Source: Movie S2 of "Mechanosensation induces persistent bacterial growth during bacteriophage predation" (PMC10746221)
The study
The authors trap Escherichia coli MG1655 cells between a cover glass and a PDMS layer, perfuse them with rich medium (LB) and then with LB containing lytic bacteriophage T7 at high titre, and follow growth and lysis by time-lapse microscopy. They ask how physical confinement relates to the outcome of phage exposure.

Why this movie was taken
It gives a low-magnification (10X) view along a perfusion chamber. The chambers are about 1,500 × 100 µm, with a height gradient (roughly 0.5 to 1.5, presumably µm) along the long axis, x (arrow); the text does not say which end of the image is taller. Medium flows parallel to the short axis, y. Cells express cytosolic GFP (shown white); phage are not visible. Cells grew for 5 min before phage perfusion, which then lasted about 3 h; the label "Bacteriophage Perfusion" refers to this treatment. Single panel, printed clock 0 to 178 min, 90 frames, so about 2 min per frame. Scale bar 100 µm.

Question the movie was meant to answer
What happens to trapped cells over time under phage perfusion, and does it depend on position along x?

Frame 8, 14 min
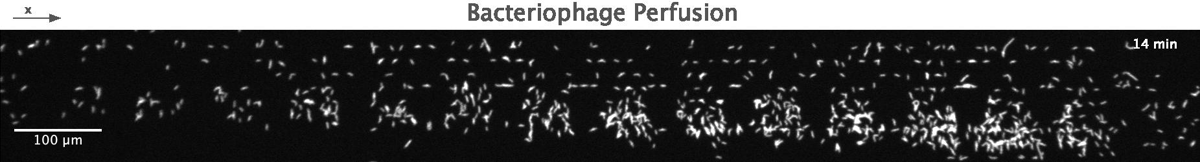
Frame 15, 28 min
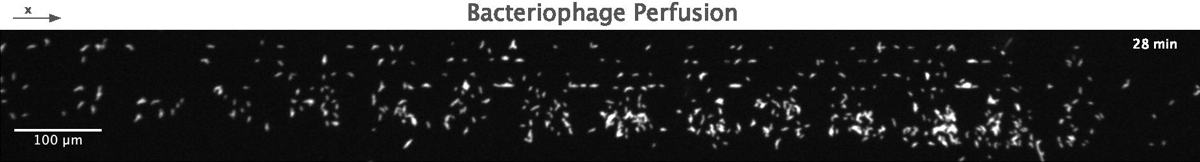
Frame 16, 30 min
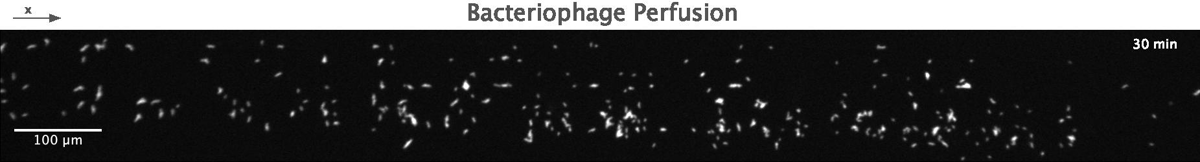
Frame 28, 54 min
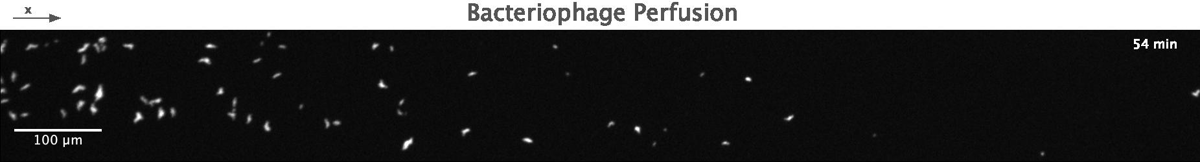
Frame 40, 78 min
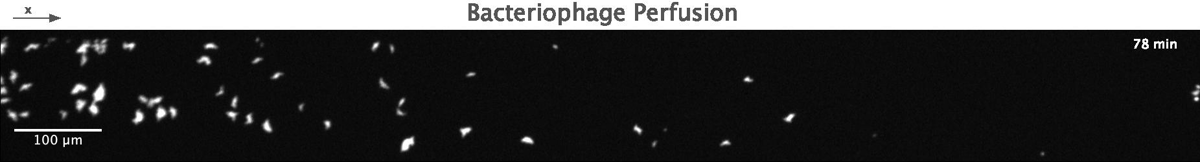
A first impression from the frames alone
Cells touching an early-lysed neighbour survive and grow for over an hour. Low x is not simply spared. Between about 14 and 24 min several members of touching groups disappear there: one arm of the Y, one bar of the T, an arm of the lower group and two small separate cells. This is the same window in which lysis starts elsewhere. The members left behind, some apparently touching the lost ones, stay in place, brighten and enlarge until about 110-120 min. If the losses are lysis, each burst should have released many T7 next to the survivor, so low phage supply at low x is a poor explanation. Protection seems to be set cell by cell, perhaps by how tightly each cell is wedged (inference). Two of the lost cells were small and dim, possibly less tightly held. Washout of loose members is the alternative.

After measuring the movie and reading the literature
Survivors sit beside cells that vanish early
In the shallow end of one chamber, 9 of 30 bacteria vanished in the first wave of losses under phage, much as elsewhere, but only 3 of the other 21 vanished in the second wave that took 175 of 199 in the middle, even though half of the 21 lay close to a cell already lost.

The low-x end is the shallowest part of the chamber (Fig 2B). The reader saw members of touching groups vanish there while neighbours grew. That is real. The left arm of the Y falls to background in one step while its stem brightens, and the dot and upright by the T and an arm of the lower group go at 20-24 min. Of 30 traced low-x peaks, 18 pass 36 min and 16 pass 110 min; 8 last to the end. But losses start at 18 min, not 14, and by event counts only 9 of 16 cells near a first-wave loss reach 38 min. "Touching" is beyond the resolution.

Phage are invisible, so lysis is inferred: losses begin together along the chamber about 14 min after the label, in place, with none at x<230 before.

The timing is the useful part. Losses come in two waves. The first takes 9/30 resolved peaks at x<240 and 72/271 at x 400-1000 (p=0.67, wide interval). The second takes 3/21 and 175/199. This holds when the cut between waves is moved and when crowding is matched: with 1-2 losses within 20 px, 1/12 are lost at low x and 16/18 in the middle. Near a first-wave loss, 10/11 v 15/163 reach 38 min. A shortage of phage is therefore a weak explanation, as the reader argued, though flow or debris could still remove progeny.

Several results narrow this. Counting all events, the low-x second wave is 10/29, and 10/18 at x 120-240; the contrast with 417/464 remains but is smaller. Beyond x=1000 the first wave is larger (47/95). There is one chamber, and only four blocks at low x.

Protection set cell by cell by wedging is not supported. Unlike pairs are no commoner than chance (16 of 43, expected 13.7), and lost cells lie at higher x within the zone, so local height plus chance suffices. Cell width was not measurable. The authors' Rcs-capsule mechanism and stochastic step would explain it, with early infections preceding protection; that sequence is untested here.

The paper plots persistence by x but, in what I could open, not neighbours or waves; the plots of Figs S1-S3 would not open. Survival beside lysed clones is already described for T4 (PMC8509860). New here is only the wave contrast, which needs replicate chambers, labelled phage and high magnification.

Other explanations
1. Low phage supply at low x (0.2). Against: similar first wave; survival near losses at matched numbers of nearby losses (1/12 v 16/18 lost). For: flow may carry progeny off, debris may adsorb them, and low x has fewer losses nearby (median 2 v 13 within 20 px). Not testable without labelled phage.
2. Washout as the main cause of low-x losses (0.1). Against: 0 losses at x<230 before 18 min under flow, synchronous onset 14 min after the label, no displaced cells. Single washed-out cells are possible; a membrane dye is needed.
3. Protection set cell by cell by wedging (first reader): not shown. Pairs of unlike fate 16 of 43, expected 13.7 +/- 2.9 (p=0.28), so neighbours look independent at a given x. Lost cells lie at higher x even inside this zone (median 151 v 81 px, p=0.005), so local height alone remains possible. This is one of the reader's own refuting outcomes. Width cannot be measured at 10X.
4. Chance infection by inlet phage before protection builds up: compatible with the best explanation and needs no width difference.
5. Genetic resistance: very unlikely; 18 of 30 low-x peaks pass 36 min and 10 of these are lost later.
6. Bleaching, focus or scaling: excluded for the named cells, since losses are local and one-step beside brightening neighbours.

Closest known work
Nearest: PMC8509860 (Attrill 2021, passages opened). E. coli and T4 in a mother machine: survivors are argued to have met phage partly because surrounding clones lysed in their immediate proximity, releasing about 100 virions each; survival linked to low OmpC. Same observation and logic. Differs: T4, separate channels, receptor level, no height gradient.
PMC10746221 (source, opened): height-dependent, stochastic persistence; no neighbour or wave analysis.
PMC12528386 (passages opened): under confinement, cell width correlates with rprA expression; makes wedging plausible, no test of phage survival in the passages read.
PMC7035299 (search opening only): model of spatial separation and colony self-protection.
Left as new: a similar first wave and a reduced second wave at low height, in one chamber.

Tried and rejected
Neighbour fate beyond position: join count null at low x (p=0.28) and at x<400 (p=0.76). At low x, closeness to a loss made no detectable difference to survival (10/11 v 8/10, p=0.59); at x 400-1000 close cells did worse (15/163 v 9/36 survive, p=0.02), which fits local spread there. Initial brightness: no difference. Adjacency from static peaks alone found no pairs at low x (0/0), because touching lost cells merge with the survivor; replaced by distance to loss events, radii 5-15 px. Loss threshold 0.3-0.6: second wave 2-3 lost at low x each time, but first-wave fractions shift (7-12 of 30). Trace method: 0 false losses in 438 peaks before frame 10. Blob counts in crowded regions miss or merge cells.

